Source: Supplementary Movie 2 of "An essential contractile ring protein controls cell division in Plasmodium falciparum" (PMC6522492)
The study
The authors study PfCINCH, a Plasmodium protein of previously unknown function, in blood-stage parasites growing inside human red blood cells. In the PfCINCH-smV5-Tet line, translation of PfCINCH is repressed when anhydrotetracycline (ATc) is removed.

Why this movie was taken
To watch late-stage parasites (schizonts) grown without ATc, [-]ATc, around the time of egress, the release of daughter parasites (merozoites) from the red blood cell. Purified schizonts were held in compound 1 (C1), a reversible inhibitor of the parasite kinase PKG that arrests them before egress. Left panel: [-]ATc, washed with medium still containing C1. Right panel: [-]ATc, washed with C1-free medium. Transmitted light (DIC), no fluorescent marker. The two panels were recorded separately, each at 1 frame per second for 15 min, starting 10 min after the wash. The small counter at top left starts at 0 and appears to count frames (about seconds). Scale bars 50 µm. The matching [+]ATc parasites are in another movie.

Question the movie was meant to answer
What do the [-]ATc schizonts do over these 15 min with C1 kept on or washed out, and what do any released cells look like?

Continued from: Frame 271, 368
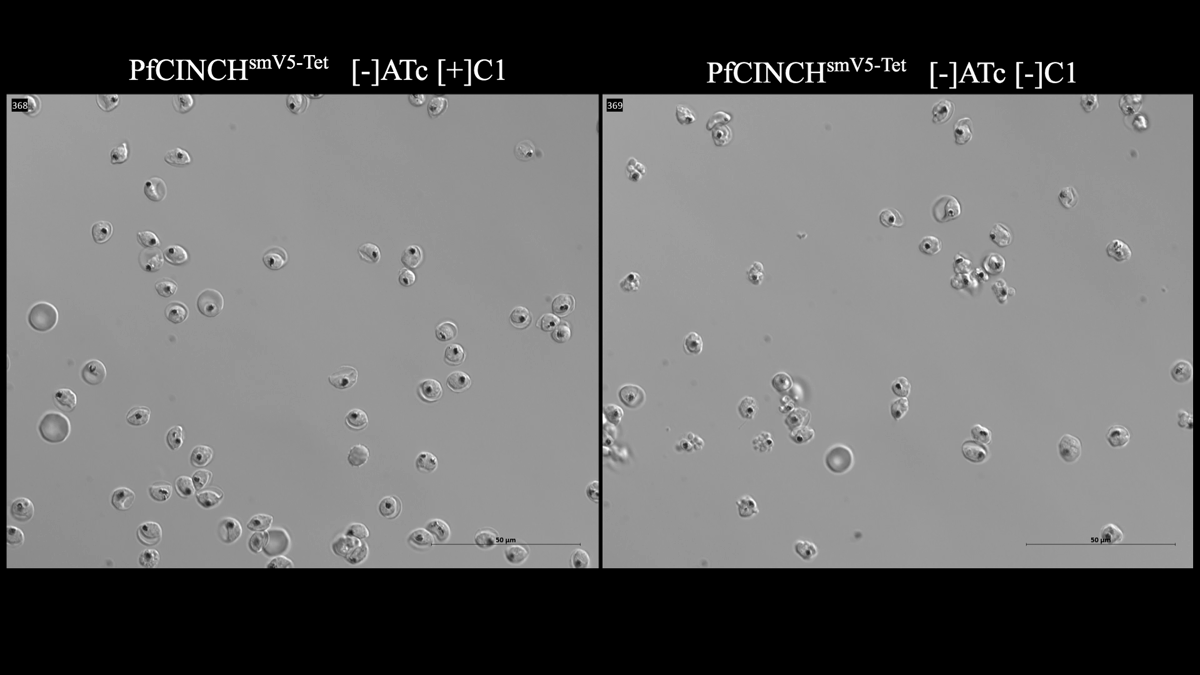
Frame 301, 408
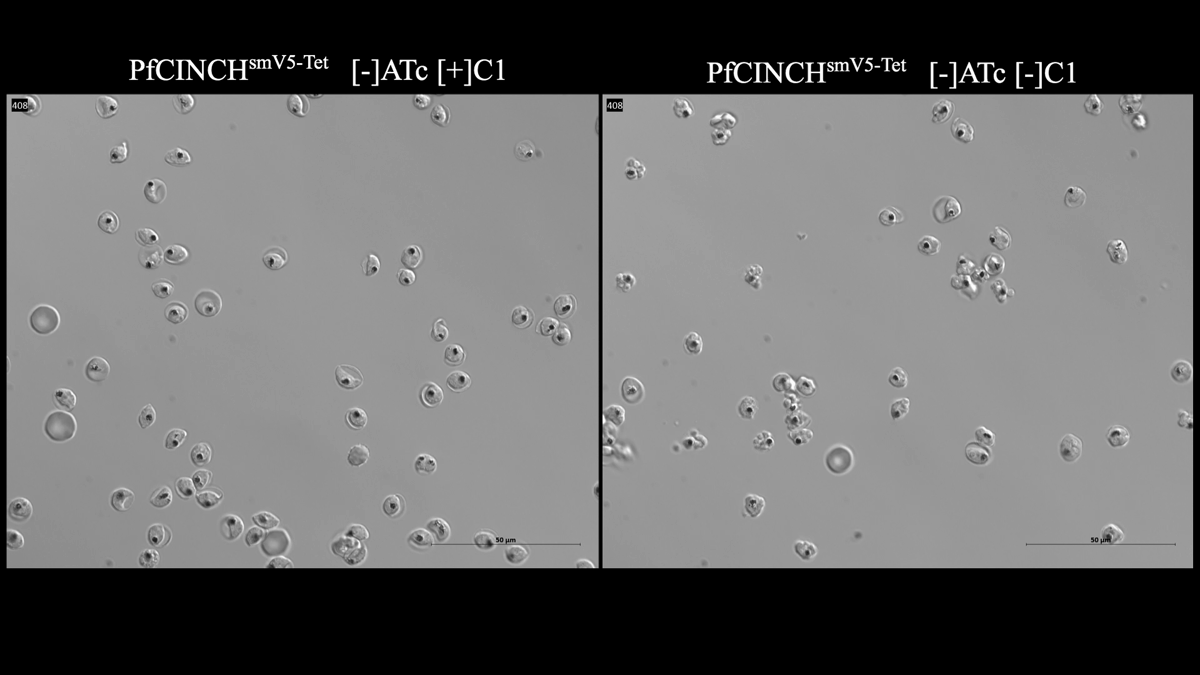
The PfCINCH-depleted parasite that left the focal plane near the uninfected red cell settles back by about clock 395–408 with a smooth host outline still round part of it. It was therefore lifted aside, not released, and it remains to be seen whether it egresses.

Released clumps continue to change without bursting. The rosette close to the second one has a rounded body lying clear of its pigment by about clock 382. The lone parasite between the first rosette and the upper cluster, whose body had become two-lobed, separates into distinct lobes by about clock 382, with one protruding from the pigmented part, so it has probably egressed. The clump near the first rosette opens its lobes wider by about clock 401. Under the cap-shaped cell, the neighbouring schizont loses its loose host rim and looks lobed by about clock 408, probably another rupture.

The first two rosettes remain gathered around their pigment nearly 5 and over 4 min after rupture, about 16.8 min after the wash. The faint ring that surrounded them earlier is no longer evident, so retained membrane explains their cohesion less well than a mechanical tie at the daughters' bases.

With C1 present, two infected cells tip to narrow side views, with parasite, pigment and thin host rim still together, so PKG-dependent egress remains blocked.

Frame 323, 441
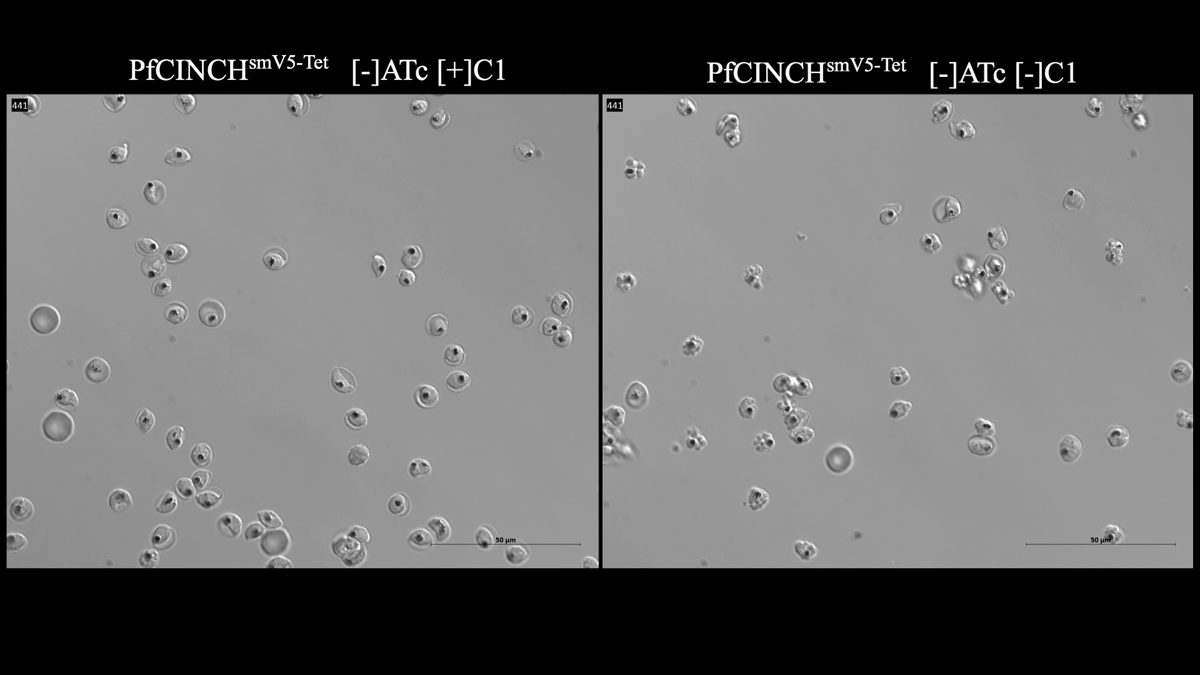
A burst of egress runs through the PfCINCH-depleted schizonts without C1, about 17 min after the wash, and every parasite leaves a clump. Between clock 414 and 421 the smooth-rimmed schizont above the cluster beside the uninfected red cell abruptly becomes a knobbly rosette, and so does a parasite on the near side of the upper cluster. By clock 428 the isolated parasite on the far side of the upper cluster does the same, and one near the top edge follows within seconds. Around clock 434–441 a cell just outside the upper cluster rounds up and then shows bare lobes, and a schizont close to the lower field edge probably opens too.

Such close timing among separate cells probably reflects similar maturity and simultaneous release from C1, so that PKG and SUB1 signalling finish together. A parasite in the upper cluster also becomes bright and blurred. It has lifted from the focal plane, perhaps pushed by its rupturing neighbour, so I do not count it.

The first two rosettes still do not disperse, about 5.5 and 4.7 min after rupture, which further supports persistent attachment, probably through unsevered bases. The C1-treated parasites roll but keep their host rims, so the PKG block holds.

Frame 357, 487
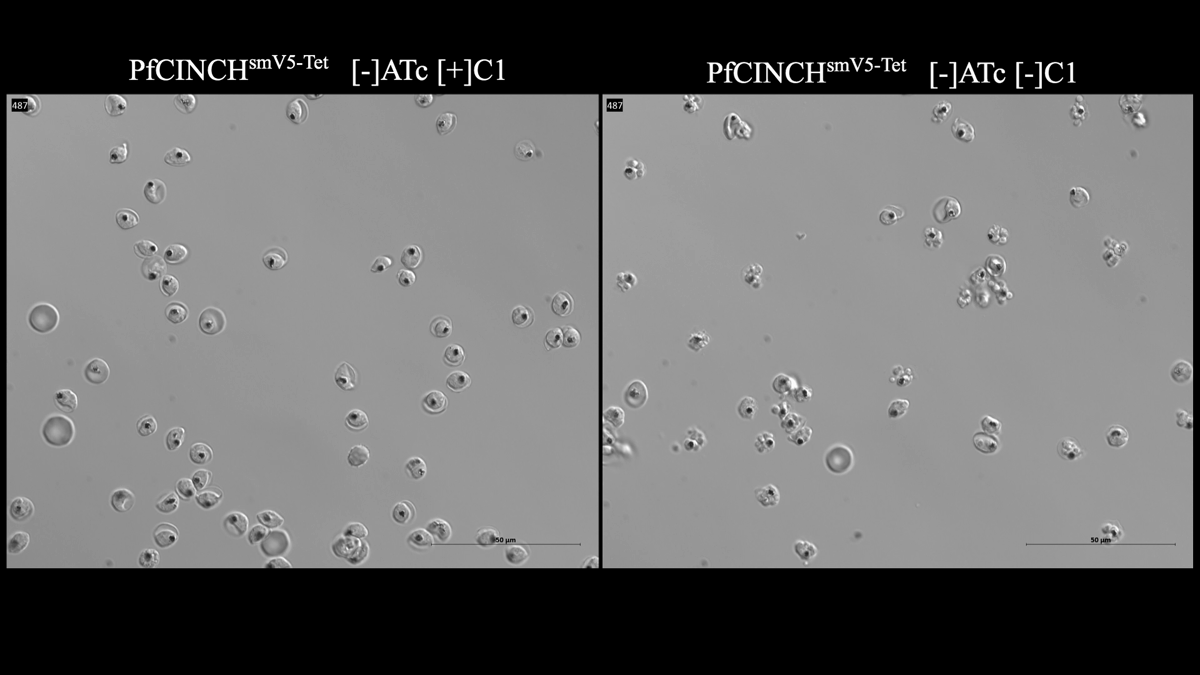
Several more PfCINCH-depleted schizonts rupture their host cells without C1, about 18 min after the wash, and again each leaves a clump instead of free merozoites. Between about clock 474 and 487, a lone parasite midway between the two clusters and one just above the upper cluster lose their compact outlines and open into lobed clumps around their haemozoin. An oval cell far beyond the uninfected red cell opens by clock 487. So does the parasite that had been lifted aside in the cluster by the uninfected cell, which kept part of its smooth rim until about clock 474. Near the top edge, a lobed parasite loses its loose rim at about clock 467. The grouping probably reflects similar PKG–SUB1 timing after C1 removal. Other C1-free cells still keep smooth host rims, so the response remains staggered.

The parasite on the far side of the upper cluster that ruptured by clock 428 spreads its lobes wider from about clock 454, yet they stay gathered. The first two rosettes have held for about 6.2 and 5.5 min. Spreading without separation fits a tether at the daughters' bases better than general adhesion along their sides, though retained membrane remains possible.

The C1-treated parasites only turn and drift inside intact host cells.

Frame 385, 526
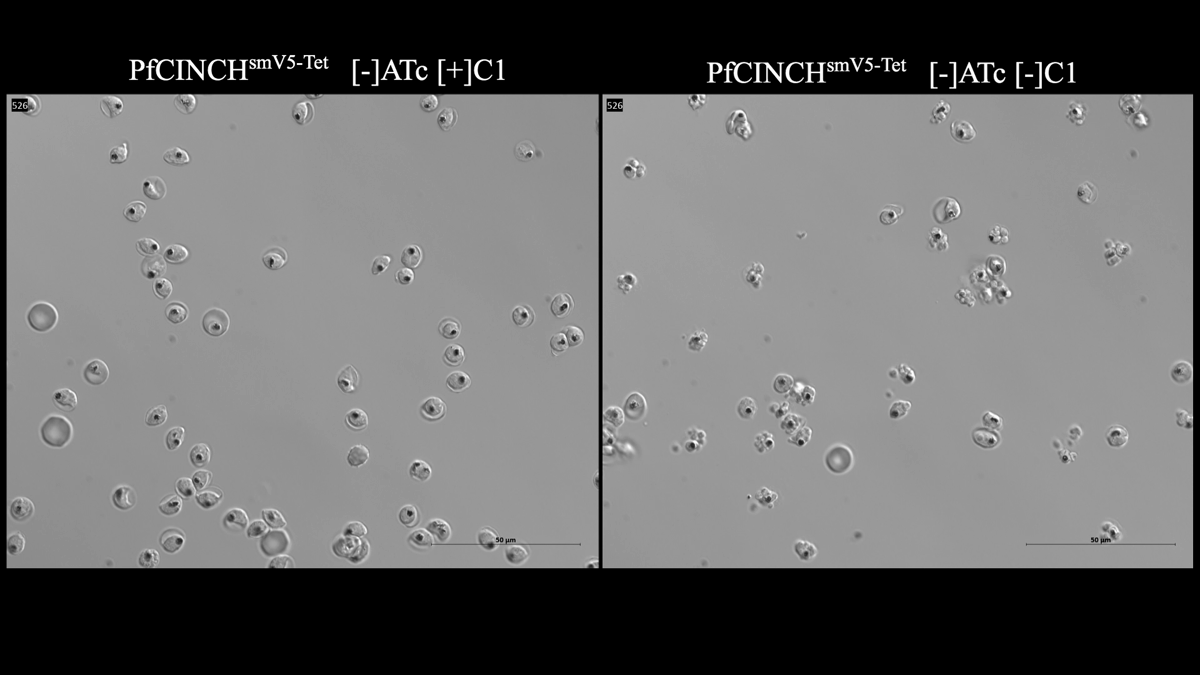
More PfCINCH-depleted clumps partly come apart, about 18.8 min after the C1 wash. The oval parasite far beyond the uninfected red cell, which opened by clock 487, stretches and then divides by about clock 500–507 into several pieces, with dark pigment in the lower one. The lone clump midway between the clusters has small bodies clear of it from about clock 494, one of them several micrometres away by clock 526. These could be single merozoites or small groups still fused, so attachment is not absolute. Probably some connections are weaker or some daughters were severed, perhaps because PfCINCH knockdown is incomplete. Most lobes still stay together, and the first two rosettes have held for nearly 7 and over 6 min.

The lone schizont below the second rosette egresses now. It rounds up at clock 500 and by clock 507 has opened abruptly into a looser, lobed clump with small bodies at its edge, a few of which drift clear by about clock 520.

The C1-treated parasites only tip inside their host cells.

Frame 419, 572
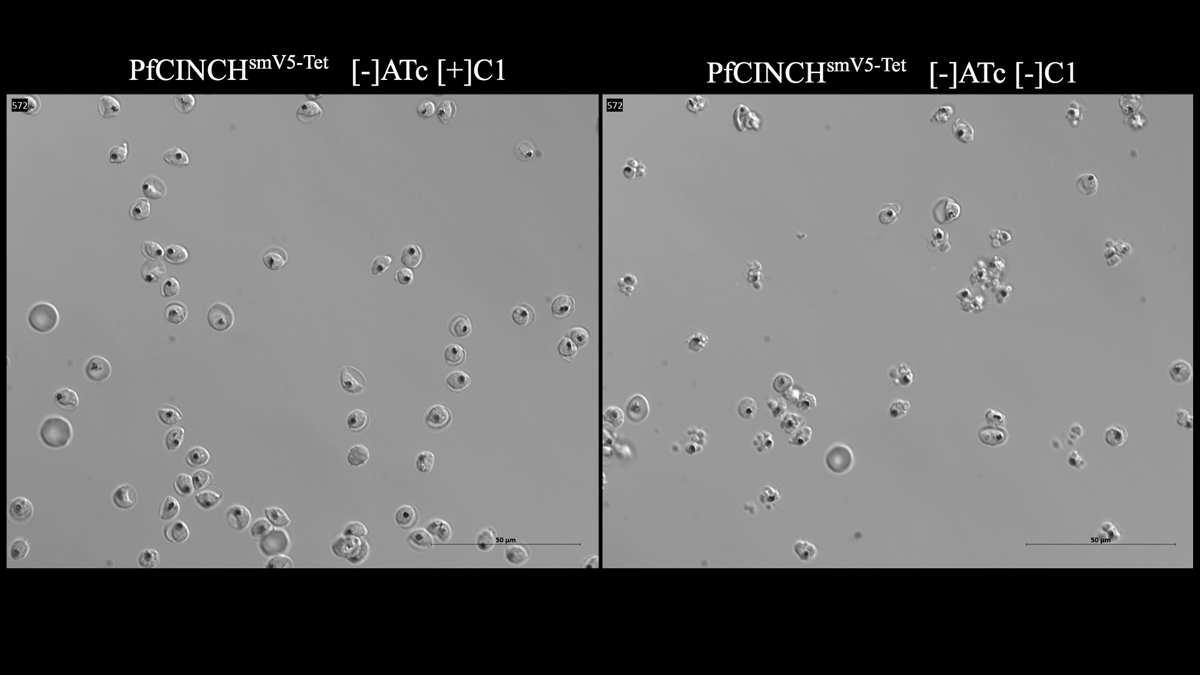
The remaining smooth-rimmed PfCINCH-depleted schizont in the upper cluster probably ruptures its host cell about 19.5 min after the C1 wash. It is still round at clock 559, but by clock 572 its outline is gone and it has joined its neighbours as a knobbly clump around haemozoin. The compact cell just below the clump midway between the clusters also looks more lobed, but it keeps its outline. A few C1-free cells still keep a host crescent, probably because they are less mature.

One small body from that midway clump wanders several micrometres away by about clock 530 and lies back against it by clock 572, so it is either free and drifting or held on a long, thin tether. A second, blurred body stays at one place just beside the clump. Partial separation persists elsewhere: the divided oval parasite remains in pieces, and faint small bodies lie apart from the clump below the second rosette. The first two rosettes have held for about 7.7 and 6.9 min, still favouring incomplete severing of daughters.

The C1-treated parasites only turn inside intact host cells.

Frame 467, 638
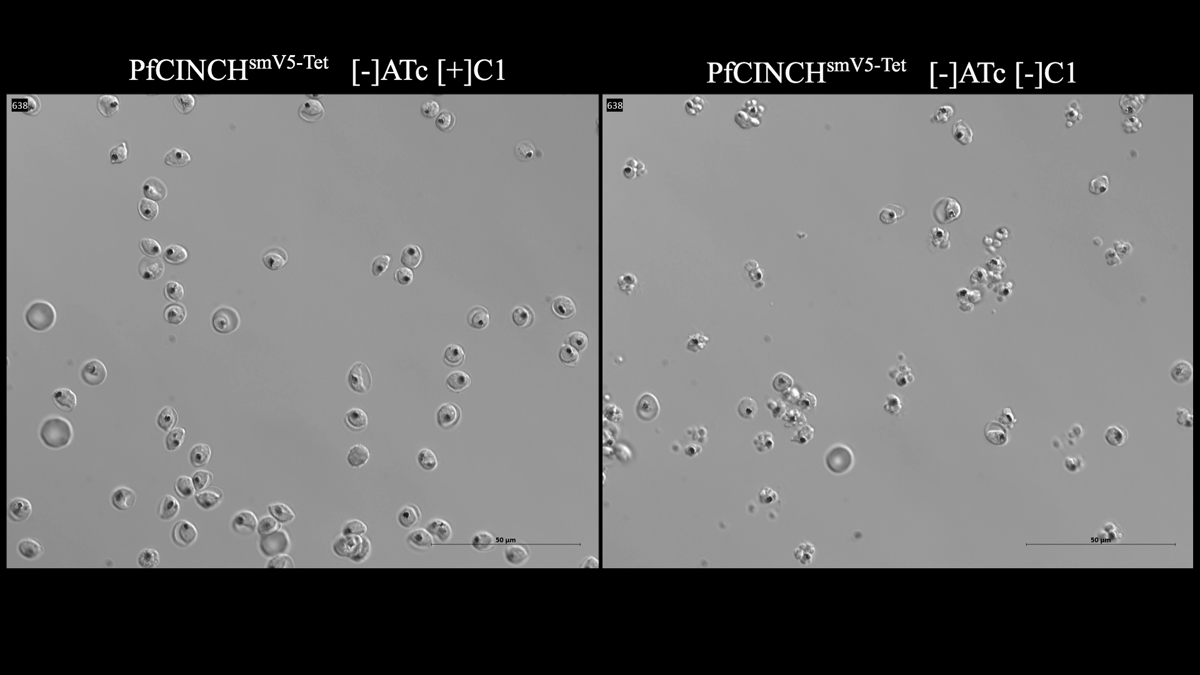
Several PfCINCH-depleted schizonts rupture their host cells late, by about 20.6 min after the C1 wash. The compact cell below the midway clump loses its outline between about clock 586 and 592. The schizont touching the large smooth-rimmed cell, near the pieces of the divided oval parasite, sprouts small lobes at about clock 605. At the field edge nearest the cluster by the uninfected red cell, a parasite also becomes lobed. Inside that cluster, the cell beside the lowest neighbour loses its host crescent and is a spread clump by about clock 625–638. At the lower field edge, another opens into a ring of lobes by clock 638.

The cap-shaped cell near the top turns so that its already released, lobed neighbour comes into view beside it; its own host outline is only bent.

Some released clumps loosen further. The midway clump extends small bodies from about clock 605, two rounded bodies lie beside the clump just above the upper cluster, and the far-side rosette loses one body, which moves away from about clock 612. These are probably single merozoites or small fused groups coming off a still-joined mass. The first two rosettes remain gathered nearly 9 and 8 min after rupture, favouring persistent joining.

A few C1-free cells keep a host crescent. The C1-treated parasites only turn and drift, so PKG inhibition still blocks egress.

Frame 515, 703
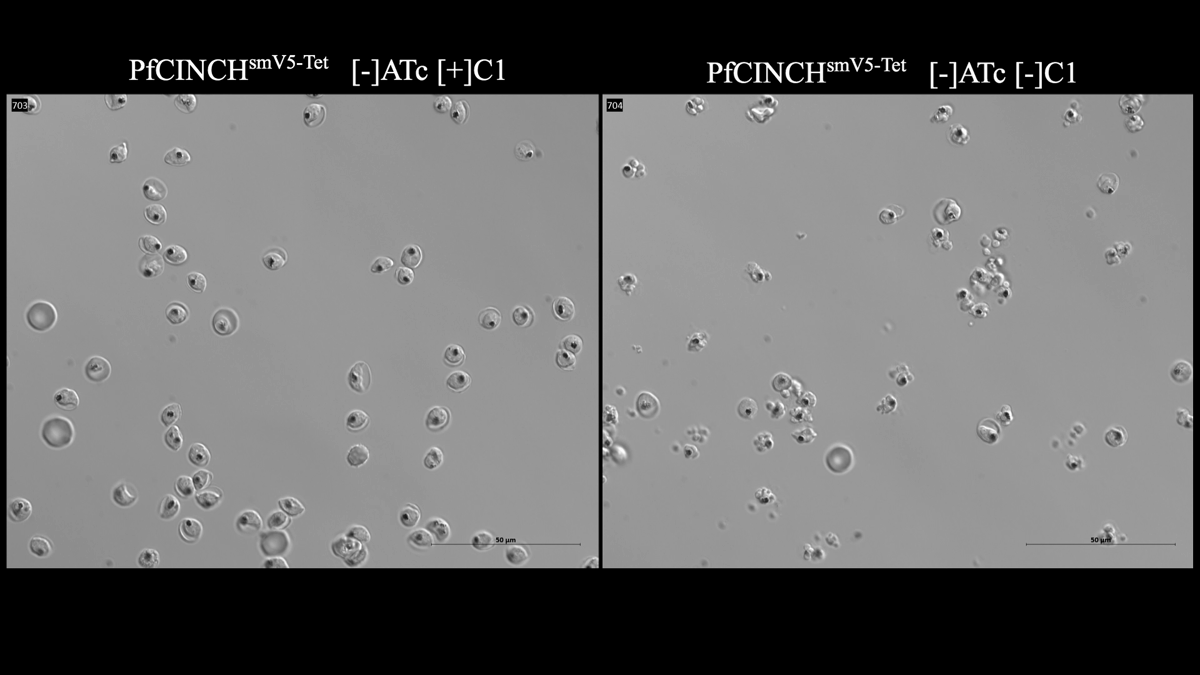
The PfCINCH-depleted clumps that have already egressed continue to loosen, about 21.7 min after the C1 wash, but they still do not scatter as a spray. At the lower field edge, the parasite that had just opened flies apart into several pieces by about clock 645–658, and by clock 703 one multi-lobed piece is moving away from the pigmented part. At the field edge nearest the cluster by the uninfected red cell, the newly opened parasite also has rounded bodies lying clear of it from about clock 645. The bodies from the clump just above the upper cluster are strung out, while most of the cluster's lobes stay close together. Weak connections are probably stretching or giving way, although passive drift could spread daughters that had already been severed.

One more schizont opens: near the top edge, the cell with a loose host membrane loses it between about clock 671 and 691 and becomes a knobbly rosette. The first two rosettes remain gathered nearly 10 and about 9 min after rupture, still favouring joined bases without excluding adhesion.

A few C1-free cells keep a host crescent, including the large one beside the upper cluster, so they have not egressed. The C1-treated cells roll and one drifts away from its neighbour, but their parasites stay enclosed, consistent with continued PKG inhibition.

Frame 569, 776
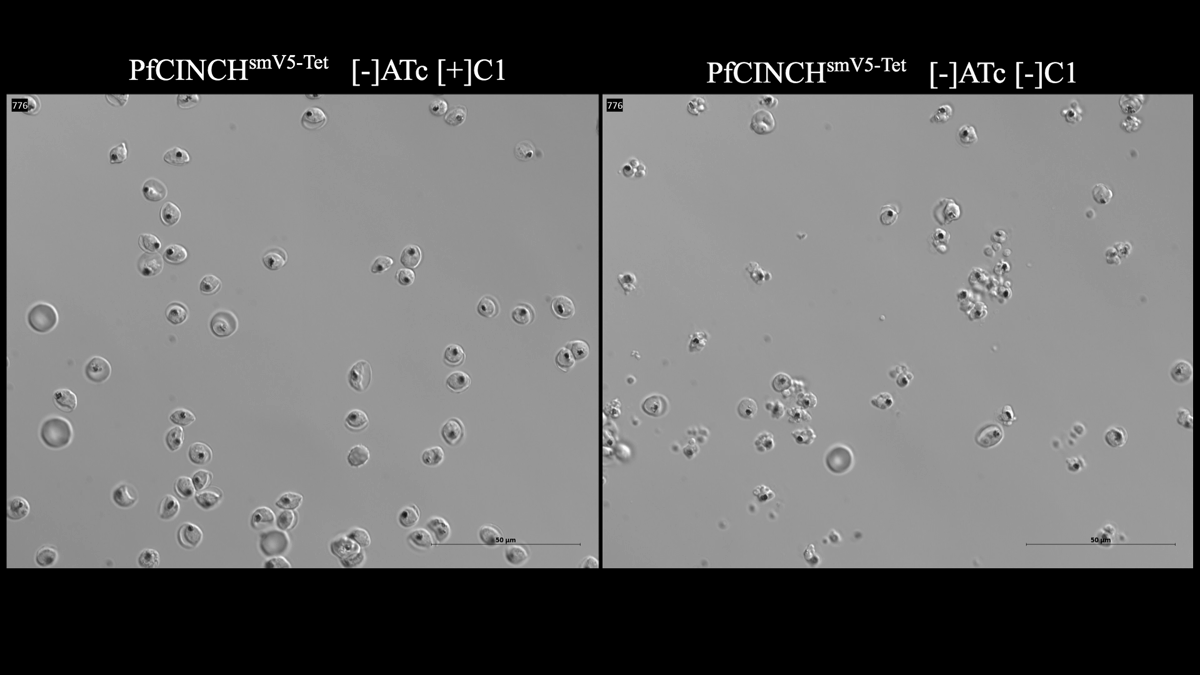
The PfCINCH-depleted parasites already released without C1 stay mostly as clumps, and no new rupture is certain about 22.9 min after the wash. The first two rosettes remain gathered around their pigment about 11 and over 10 min after rupture, and the upper cluster and midway clump hold their loosened arrangement. Incomplete severing remains the likely cause. The piece that left the broken parasite at the lower field edge now lies well clear of its pigmented part, so some weak connections probably give way, or already severed daughters drift off.

Several schizonts still have not egressed. The large cell touching a released parasite near the divided oval one turns from a crescent view to an oval but keeps its smooth rim, so it has tipped. The cap-shaped cell near the top separates from its released neighbour and, by about clock 763, lies flat as a smooth, round, pigmented host cell, so it is still enclosed. The large cell beside the upper cluster keeps its crescent, but small bumps begin to form on its host rim from about clock 760.

The C1-treated parasites turn and drift inside intact host cells, so the PKG arrest persists.

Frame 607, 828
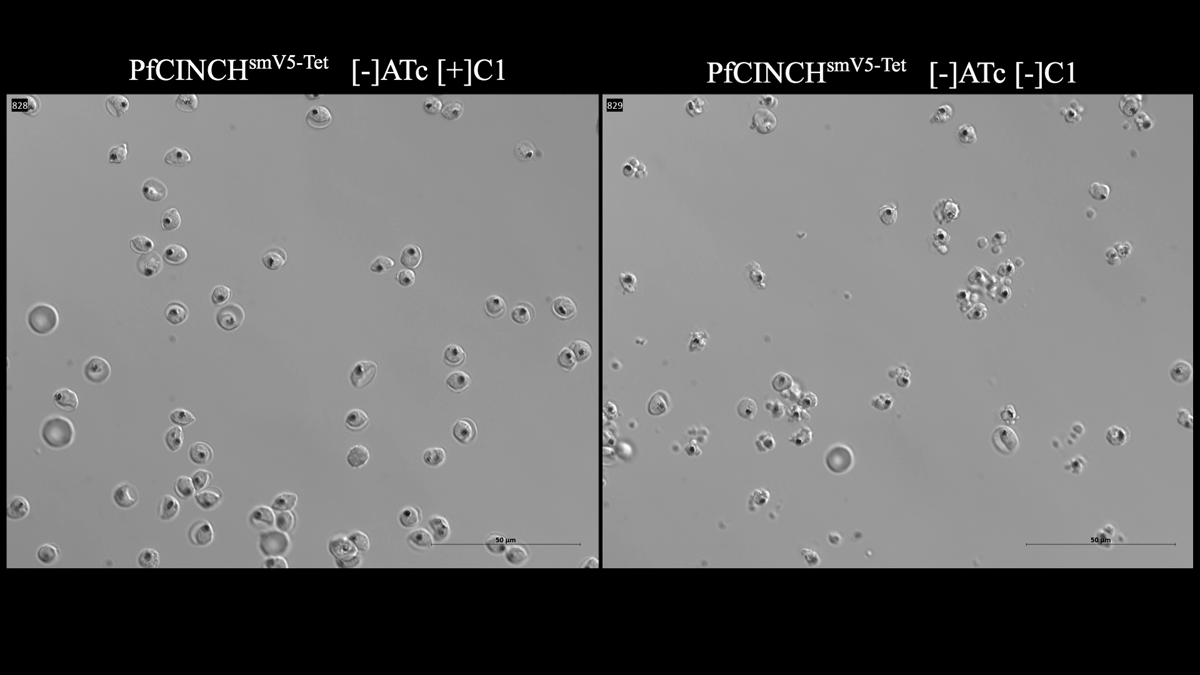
The large infected cell beside the upper cluster crenates, about 23.8 min after the C1 wash. Bumps spread round its whole host rim over about a minute and are sharp spikes by about clock 823. Its parasite remains a smooth, bounded mass beside the remaining host cytosol. Host cells become spiky when their membrane or volume is disturbed, so this probably reports stress on a still unruptured red cell, and the bumps should not be read as emerging merozoites.

A parasite released earlier at the far upper edge now divides: it is a compact lobed clump until about clock 785, and by clock 809 a small piece lies apart from the pigmented part. Most other clumps barely spread further, and the first two rosettes remain gathered nearly 12 and over 11 min after rupture. That still favours incompletely severed bases, with adhesion not excluded. The large oval cell touching a released parasite turns upright with its smooth rim intact, so it has not egressed. No new rupture is certain in this interval.

With C1 present, one small infected cell rolls and drifts against a larger neighbour. Parasites there stay enclosed, as PKG inhibition predicts.

